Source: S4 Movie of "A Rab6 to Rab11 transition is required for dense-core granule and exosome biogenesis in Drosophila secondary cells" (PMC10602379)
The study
The authors use secondary cells of the Drosophila male accessory gland, which have unusually large secretory compartments (about 5 µm across), to study how dense-core granules and exosomes are made. They combine live imaging of tagged Rab GTPases, which mark membrane identity, with gene knockdown.

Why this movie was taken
It is part of the basic description of compartments in unmanipulated cells, with no knockdown. An accessory gland from an adult male, kept at 29°C for about 5–7 days after eclosion, was dissected and imaged live ex vivo by wide-field fluorescence microscopy. Both markers are made from the endogenous gene loci: CFP-Rab6 (cyan) and YFP-Rab11 (yellow). One merged fluorescence panel, with no transmitted-light channel; a single focal plane. The printed clock runs from 0 to 384 min over 33 frames, so about 12 min apart. The scale bar is probably 10 µm, as in the related figure; its length is not stated for the movie.

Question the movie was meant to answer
How do the Rab6 and Rab11 signals on individual large compartments, and the size and contents of those compartments, behave over several hours?

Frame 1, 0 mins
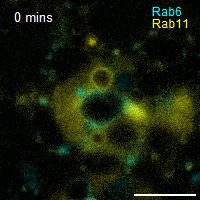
A secondary cell of the male accessory gland makes seminal fluid components and stores them in unusually large compartments, each bounded by a single membrane and able to hold a protein dense core and exosomes, which form as vesicles inside the lumen. Rab GTPases bind membranes in their active state, so they report identity: Rab6 is known from other work for Golgi and post-Golgi traffic, Rab11 for recycling and secretory traffic. Because both are tagged at their own loci, the signals should reflect normal levels. The movie asks whether a compartment keeps one identity or exchanges Rabs as it matures.

At the start, the cell holds compartments of different identity side by side. The largest, about 6 µm across if the bar is 10 µm, carries mainly Rab6 around a dark lumen, with some overlapping Rab11. A smaller neighbour has a Rab11 rim. A dense Rab11 patch abuts the large compartment, perhaps clustered recycling membrane or a compartment grazed by the focal plane. Broader Rab11 haze is probably cytosolic or out-of-focus protein. Scattered Rab6 spots are probably the dispersed Golgi units typical of fly cells. Other dark spaces lack a clear rim and could be compartments carrying neither Rab, or nuclei. Without transmitted light, an unlabelled dense core would be invisible, so a dark lumen need not be empty.

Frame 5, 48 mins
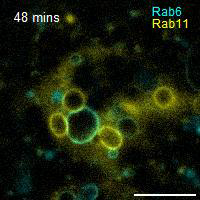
Over this interval the large compartment keeps its Rab6 identity while Rab11 compartments crowd against it. Its rim stays Rab6-rich and its size barely changes, still about 5–6 µm across if the bar is 10 µm, so no wholesale exchange of Rabs has happened yet. By 36–48 min the rim shows more overlapping Rab11, perhaps early recruitment, although sharper focus and light from adjoining Rab11 membranes could contribute.

Three Rab11 compartments now touch it, one denting its upper side, yet the boundaries persist, so contact has not led to visible fusion. Their rims sharpen quickly as the surrounding haze thins, which suggests that drifting compartments entered the focal plane rather than formed anew. The distant haze likewise resolved into a Rab11 ring, so part of what I called cytosolic haze was probably out-of-focus compartment membrane.

A small compartment carrying both Rabs now sits beside the lower Rab11 compartment, possibly a younger intermediate. Faint Rab11 signal inside some lumens could be exosomes or out-of-focus membrane.

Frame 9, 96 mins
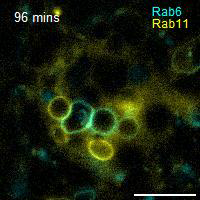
The cell now holds two large Rab6 compartments pressed together. Where a hazy patch carrying both Rabs lay, a bright Rab6 spot shows at 60 min, a rim by 72, and a sharp ring about 4–5 µm across by 84. It could be assembling from Rab6 membrane supplied by the Golgi, but a compartment moving into focus would look much the same.

The original Rab6 compartment keeps its identity while Rab11 on its rim creeps up relative to Rab6. Its section drops from about 5.3 µm at 48 min to 4 µm at 72–84, then recovers to about 4.7 by 96 (if the bar is 10 µm). The rebound suggests deformation or a shifted section, perhaps on top of a modest real contraction. The round Rab11 neighbour dents it, suggesting a soft membrane, yet both boundaries persist without visible fusion. The bright wall between the Rab6 compartments probably sums two membranes.

Rab6 signal first appears inside the original compartment along one side at 60 min and is a distinct internal patch by 96. It could be vesicles budding into the lumen, or sloping membrane.

The Rab11 compartments keep their identity; two blur away, probably by leaving focus. The small compartment carrying both Rabs cannot be followed reliably, so I would withdraw my suggestion that it was a maturation intermediate.

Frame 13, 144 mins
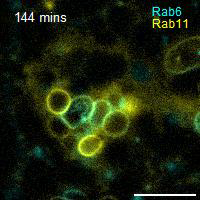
The Rab6 compartments deform as their neighbours pack around them and slowly gain Rab11, though neither switches to a Rab11 identity. On the original compartment's rim, Rab11 relative to Rab6 rises by about a quarter between 96 and 144 min, mainly as rim Rab6 declines. The newer compartment stays round but shrinks slightly in section until about 120 min, then flattens to roughly 3 by 4 µm (if the bar is 10 µm), wedged between the original and a compartment carrying both Rabs. Squeezing is the simplest reading, though tilting out of focus would also shrink the section. Its rim also gains Rab11, with some light from neighbouring haze.

Rab6 signal persists inside the original compartment in every frame, and from about 108 min forms an arc beside a darker region. That makes internal vesicles or infolded membrane more plausible, although an overlying membrane remains possible.

A separate, larger compartment carrying both Rabs, at least 5 µm across, comes into view away from the cluster. It holds a bright punctum with both Rabs, as intraluminal vesicles might.

The lower Rab11 compartment keeps a Rab11-filled lumen, while its upper counterpart stays darker inside. Rab11-positive exosomes could explain this, but so could a shallower section. All the contacts still occur without visible fusion.

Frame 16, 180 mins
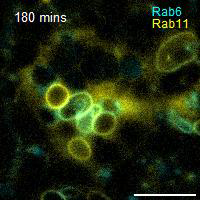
The newer Rab6 compartment is remodelling, while the original one settles into a mixed Rab6/Rab11 identity. The original's rim looks steadily more Rab11-rich, but most of the change in this interval is diffuse Rab11 light rising both inside and outside it; Rab11 standing out above that background increases only about a tenth from 144 to 180 min. This still fits slow recruitment without fusion, most of it begun earlier. The compartment relaxes from a dented shape into a smooth oval about 4 by 5 µm (if the bar is 10 µm).

Inside it, the Rab6 arc becomes a curled band bounding a darker region, clearest at 168 min. This strengthens the case for internal vesicles or folded membrane; an unlabelled dense core could exclude them from the dark part, but an overlapping compartment could look similar.

The newer compartment continues to collapse in section: its upper end narrows to a neck, and by 180 min a ring about 1.5 µm across sits beside a patch filled with both Rabs. Fission is possible, but so is an oblique cut through one folded compartment.

The lower Rab11 compartment dims by 168 min, with Rab11 and Rab6 on its rim falling by similar proportions. A shift in focus therefore fits better than loss of Rab11.

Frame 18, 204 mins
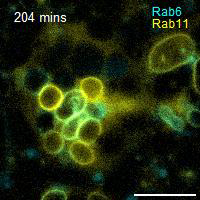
The newer Rab6 compartment stops collapsing and regains a continuous boundary, now carrying both Rabs. At 180 min it was a filled patch beside a small ring. By 192 min that ring is no longer distinct, and by 204 min the compartment shows a clear oval rim, roughly 3 by 4 µm if the bar is 10 µm. This weakens my fission idea: one folded compartment cut obliquely fits better, although rapid re-fusion cannot be excluded. Its mixed rim resembles the original compartment's, consistent with Rab11 recruitment onto Rab6 membrane, but adjoining membranes still contribute light.

The original compartment keeps its mixed rim, and its internal Rab6 arc is clearer, still bordering the darker region. Its persistence favours a stable internal structure, such as vesicles or folded membrane around an unlabelled core.

Two Rab11 compartments sharpen into rings where there had been haze or a faint outline, one against the original compartment. Drift into focus explains this more simply than new formation, and neither visibly fuses.

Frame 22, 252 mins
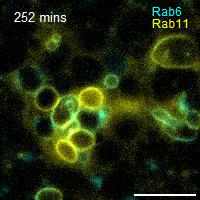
One Rab11 compartment loses Rab11 from its rim while keeping its Rab6, so identity can fluctuate on a single membrane. Beside the original compartment, its rim Rab11 halves between 216 and 228 min, yet faint Rab6 on the same rim falls only about a fifth; the rim stays sharp and the section does not shrink. Rab11 begins to return by 252. A change of focus should dim both Rabs together, so reversible Rab11 release is more likely.

The newer Rab6 compartment is lost from this section while the original keeps its mixed Rab6/Rab11 rim. The newer one's oval flattens by 216 min, becomes a filled patch by 228–240, and leaves only a sliver by 252 as Rab11 compartments close in. It was probably squeezed out of plane; no boundary visibly opens into a neighbour, though unseen fusion or shrinkage remains possible.

Inside the original, the Rab6 arc resolves into small loops, then a compact patch at one end, fitting mobile vesicles or folded membrane better than the fixed structure I suggested.

The larger isolated compartment now has a more Rab11-rich rim and holds separate puncta, one of them Rab6-rich. Two roughly 2 µm rings carrying both Rabs appear (if the bar is 10 µm), and a dark compartment opens beside a bright Rab6 spot, perhaps Golgi. These could be young compartments, or existing ones drifting into focus.

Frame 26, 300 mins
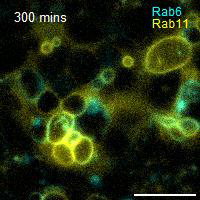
The original compartment keeps its size, about 4.5 µm (if the bar is 10 µm), and still carries both Rabs. Rab11 on its rim has levelled off, while Rab6 keeps slipping, so exchange continues slowly. Its internal Rab6 loops rearrange but stay near one end, consistent with mobile vesicles or folded membrane beside an unlabelled core.

The Rab11 compartment beside it brightens again at 264–276 min, then loses half its rim Rab11 by 288, while Rab6 on that rim changes little and the section does not shrink. A second cycle on a sharp rim supports reversible Rab11 binding rather than drift through focus. Its upper neighbour also dims by 288, but there both Rabs fall and the rim blurs before re-emerging with a dark lumen, so focus explains that change better.

A Rab6 crescent spreads over the dark neighbour, whose section widens from about 3.5 to 5 µm by 300 min. This could be a compartment gaining Golgi-derived Rab6 membrane, or simply its wider part entering focus.

Between the original and lower compartments, a small ring carrying both Rabs is clear at 276 min, then flattens into a wedge. It may be the squeezed newer compartment, still unfused, though its identity is uncertain.

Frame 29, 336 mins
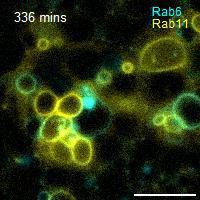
The cell is probably building or enlarging Rab6 compartments while its Rab11 compartments regain Rab11. The dark compartment under the Rab6 crescent now has a faint, nearly continuous Rab6 rim and measures about 5.5–6 µm across (if the bar is 10 µm). By 336 min a compact, bright Rab6 mass sits at its edge, consistent with Golgi-derived membrane docking or with material just inside the rim; delivery is not visible. At the field edge, Rab6 patches beside another dark lumen give way to a smooth Rab6 ring between 312 and 336 min, as if patchy Rab6 spread around the membrane. Drift through focus could mimic both.

On the far side of the Rab11 pair, a dark compartment long surrounded by diffuse Rab6 tightens from about 4 to 3 µm and gains a sharp rim carrying both Rabs. It may be contracting as it matures, or coming into focus.

The two upper Rab11 compartments regain bright rims one after the other, the one nearest the Rab6 mass first. Their sizes barely change and Rab6 on them rises little, which favours real Rab11 return.

The original compartment loses more Rab6 from its rim at constant Rab11. Its internal loops compact toward the wedge, which briefly reopens as a ring before flattening. No boundary visibly fuses.

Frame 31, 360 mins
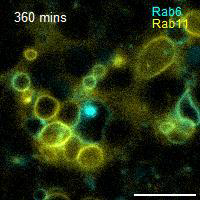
The original compartment still carries both Rabs, and their balance on its rim holds steady from 336 to 360 min, so the extra Rab11 tint at 360 mostly reflects crowding by Rab11 membrane. It becomes a smooth oval as the wedge disappears beside it, and its compact internal loops spread into a diffuse patch without a visible opening to a neighbour.

The Rab11 compartment nearest the Rab6 mass dims again. Its rim Rab11 falls by half from 336 to 360 min, while Rab6 on that rim does not fall clearly and the section does not shrink; its neighbour stays bright. Selective Rab11 loss is therefore the better reading, although Rab6 light from the adjoining compartment complicates it.

The large Rab6 compartment gains a clearer edge where it meets its neighbours, and the Rab6 mass now lies well within its outline, only about 1.5 µm from the centre at 360 min (if the bar is 10 µm). The mass and the rim are in focus together, so an internal structure is more likely than docking from outside, though membrane above or below remains possible.

At the field edge, the round Rab6 compartment folds into a teardrop, mostly after 348 min, as compartments carrying both Rabs press beneath it. Squeezing or a changed section fits better than loss of identity.

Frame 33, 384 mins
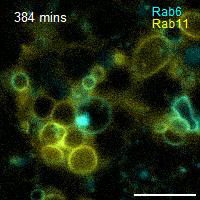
The original compartment ends the movie mixed: Rab11 looks dominant on its rim, but Rab6 remains there and in a patch inside. The balance has not moved since 336 min, and its Rab11 neighbours still show relatively less Rab6, so the Rab6-to-Rab11 transition is advanced but not visibly complete. Its section has narrowed to about 4 µm (if the bar is 10 µm). Its boundary stays closed despite being drawn into a corner against its neighbours, so gradual Rab exchange fits better than visible fusion, although crowded Rab11 membranes still add light.

The large Rab6 compartment rounds up to about 5.5 µm with a continuous Rab6 rim, as a newly enlarged compartment might. Its bright Rab6 mass lies about 1 µm from the centre at 372 min, with a band along the nearby rim, then compacts against the rim at 384. It is mobile and probably internal. In companion recordings with transmitted light, similar Rab6-bright masses sit inside the lumen of Rab6 compartments.

The far Rab11 compartment dims by 372 min, keeping its dark lumen. By 384 Rab6 on its rim has dropped too, so a focus shift explains this dip better than the earlier selective ones. The one nearest the Rab6 mass stays faint. The small compartment on the far side keeps balanced Rabs on a sharp 2.6 µm ring, and the field-edge compartment stays narrow and Rab6-rich.

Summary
Secondary cells store secretions in large compartments whose Rabs mark membrane identity. At 0 min the largest carries mainly Rab6 beside Rab11-rimmed neighbours. Its rim gains Rab11 over roughly the first 200 min, then holds that level while rim Rab6 falls to about half its 48–60 min value by 336, and the balance stays there to 384. Rab6 appears inside it at 60 min, forms an arc beside a darker region from about 108, then loops and patches that rearrange near one end. A second Rab6 compartment, clear by 84 min, narrows, carries both Rabs by 204, and leaves the section by 252. A late Rab6 compartment widens from about 3.5 to 5.5 µm (if the bar is 10 µm) between 252 and 336 min, with a mobile Rab6 mass within its outline from 348. A larger isolated compartment holds puncta carrying Rab6, Rab11 or both for hours as its rim becomes more Rab11-rich. Rab11 on at least two established Rab11 compartments falls and sometimes returns. Crowded boundaries persist without visible fusion.

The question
The movie answers this largely for one compartment. Rab6 and Rab11 share the original rim for hours: Rab11 rises first, Rab6 falls later, and the change is incomplete at 384 (compare 12, 96, 204, 336 and 384 min). The isolated compartment supports this where neighbours add no light: its rim Rab11 about doubles relative to background from 144 to 288, while Rab6 stays steady. I saw no Rab11 compartment become Rab6-rich. Contents change early, with internal Rab6 appearing before Rab11 dominates the rim. The original section falls from about 5.5 to 4.5–4.7 µm, mostly by 96 min, and to about 4 µm at the end; true volume change is unproven in one focal plane. Dense cores are unlabelled, so the frames cannot show when they form. Other work reports that core and intraluminal vesicle formation depend on this Rab6-to-Rab11 transition, and that about half of mature compartments still carry Rab6 (PMC12361456).

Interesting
1. The original compartment builds internal Rab6 structures beside a darker region (60–384), before and during its Rab11 gain. They could be vesicles budded from Rab6 membrane around a core; in other work, intraluminal vesicles carry Rab11, Rab6 or both (PMC12361456). Moderate confidence; folded or overlying membrane remains possible. Transmitted light with an exosome marker, or correlative electron microscopy, would test this.

2. A compact Rab6 mass moves within the outline of the late Rab6 compartment (348–384). Companion recordings show similar masses inside the lumen, so clustered internal membrane is more likely than docked Golgi. High confidence that it moves, moderate that it is internal. Z-stacks with a Golgi marker would decide.

3. The Rab11 compartment beside the original loses half its rim Rab11 at 228 and 288 min and recovers after each dip, while Rab6 on the same rim changes much less. Rab11 may cycle on and off mature membrane, perhaps as recycling carriers come and go. Moderate confidence: section size argues against focus drift, but a final dip affects both Rabs. Z-stacks at one-minute intervals, or photobleaching of Rab11, would test this.

